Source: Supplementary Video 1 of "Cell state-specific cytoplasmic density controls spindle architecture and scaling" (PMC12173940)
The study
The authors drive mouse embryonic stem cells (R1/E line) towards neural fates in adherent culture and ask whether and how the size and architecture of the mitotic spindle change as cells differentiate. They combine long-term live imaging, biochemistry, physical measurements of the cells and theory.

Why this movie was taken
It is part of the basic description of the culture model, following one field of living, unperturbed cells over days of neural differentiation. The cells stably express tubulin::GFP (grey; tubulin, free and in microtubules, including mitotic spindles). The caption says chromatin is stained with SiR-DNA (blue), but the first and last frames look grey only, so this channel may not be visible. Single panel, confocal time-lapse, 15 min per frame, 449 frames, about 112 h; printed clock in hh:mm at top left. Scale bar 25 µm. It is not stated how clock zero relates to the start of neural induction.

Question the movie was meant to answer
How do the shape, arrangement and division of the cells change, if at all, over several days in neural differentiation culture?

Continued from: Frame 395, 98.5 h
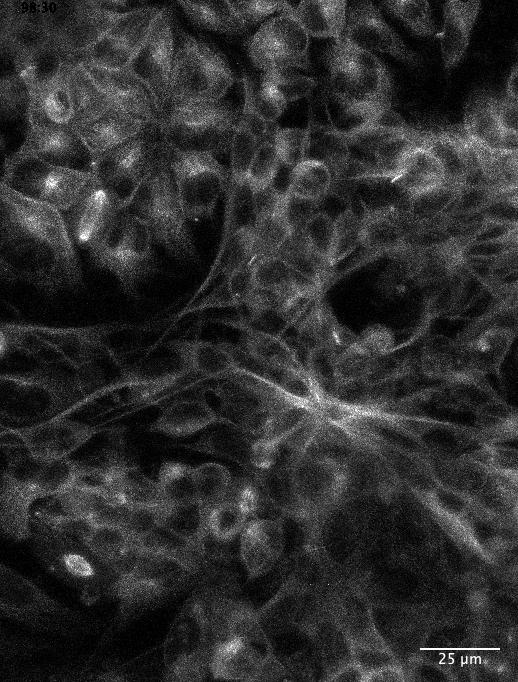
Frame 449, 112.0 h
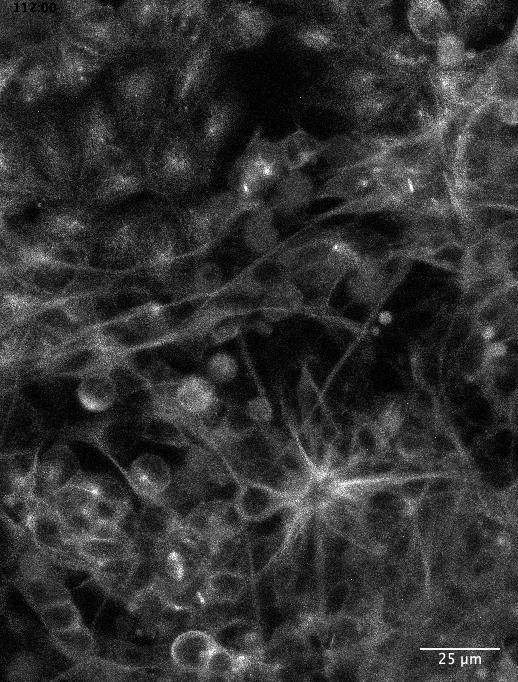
The cells end the movie as a mixed culture: one durable radial group, probably an early neural rosette, beside flat cells and thinning tissue. The central hub travels a little over 20 µm down the field, while the flat colony at the upper left stays in place, yet it remains a star to 112 h, so its adhesion outlasts the remodelling around it. Below it, three neighbouring cells hold spindles about 10 µm long at 105.5 h, the nearest within about 20 µm of the hub. Bright rounded bodies right beside it at 108.8–109.8 h, gone by 112 h, are therefore plausibly apical mitoses, though dying cells remain possible. Another focus forms at the upper right by 107.5–109.8 h, whereas the earlier one above the central hub is no longer distinct. As the cavity widens, slender microtubule-rich strands span it, more suggestive of early neurites, though stretched cells remain possible. Rounded cells without spindles gather nearby, probably detaching or dying.

Division continues: the flat upper-left colony, possibly less neural, has two cells with spindles near its edge at 106.8 h and a telophase cell at 108.5 h, and a lower-left cell holds a spindle about 9 µm long at 112 h, close to those at the start. Tissue architecture has clearly changed, but spindle length has not shown a trend.

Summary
These differentiating stem cells draw on one tubulin pool for interphase arrays, spindles and division bridges, and they keep cycling while the tissue reorganises around them. At 0 h they form a loose sheet with scattered spindles and no shared axis. By 12 h they pack into an epithelial-like patch, while rounded, tubulin-rich cells without spindles accumulate, many probably dying. Packing and loss then alternate: the sheet fills in by about 33 h, a burst of fragmentation starts near 37.5 h, and the lower-left part breaks up by 48 h.

A fan of elongated cells appears at 45–48 h, is lost for about two hours, and is back by 52–54 h. From about 64 h microtubule-rich processes meet at distinct hubs, probably early neural rosettes held by apical adhesion and constriction, though I see no lumen. Cells repeatedly round up and divide beside these hubs, as at 65–68 h. The central hub persists from about 65 h and remains a star at 112 h. By then gaps have widened, slender strands span them, and a flat colony lies at the upper left. Division continues to the end.

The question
The movie answers this partly. Cell shape and arrangement clearly change: compare the loose sheet at 0 h, packing at 12.2 h, the fan at 48.2 h, the hubs at 71.2 h and the star beside flat cells at 112 h. The change is patchy and sometimes reverses, and without fate markers I cannot assign it to neural identity.

Division mostly stays bipolar and quick to exit, with metaphase to bridged daughters often within 15–45 min, as at 03:00–03:30 and 05:15–05:45; one central cell that kept a compact tubulin mass from 29 to 32.8 h is an exception, arrested or dying. What changes is where cells divide: scattered at first, then often against the hubs, as well as outside them. Spindle-like bodies measured through the whole movie have a median length of 9–10 µm early and late, with no trend, although tilt, brightness and imperfect recognition could hide a small one. They become two to four times rarer in this plane after about 84 h, which may reflect fewer divisions or a lower focal plane. Chromosomes are not visible.

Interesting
First, the central hub attracts mitoses and moves a little over 20 µm late in the movie while staying intact; by 112 h some of its arms reach about 40 µm. Hub-side division argues for an apical junction in a rosette; a companion movie of this culture is described as showing rosette mitoses only at the centre. I am fairly sure of the hub and the mitoses but not of identity, since bundled neurites might look similar late on. Staining for ZO-1, N-cadherin, PAX6 and TUBB3, followed by laser cuts of single arms, would test this.

Second, daughters separate within minutes but can stay bridged for one to two hours, as after 06:30 and 67.5 h. Naive mouse stem cells are reported to keep bridges for about 8 h, shortening as they leave pluripotency (PMC7594744), so bridges this short would fit cells that have already left it. This is tentative, because a bar can also leave a single focal plane; tracking bridges in 3D with a midbody marker and a pluripotency reporter would test it.

Third, at least two strongly expressing cells fragment within about an hour of forming a spindle (27.0–27.5 h and 82.5–83.5 h). Mitotic errors, high tubulin::GFP or light damage could each be responsible; two cases cannot decide. Comparing survival after division with reporter level and light dose would separate these.

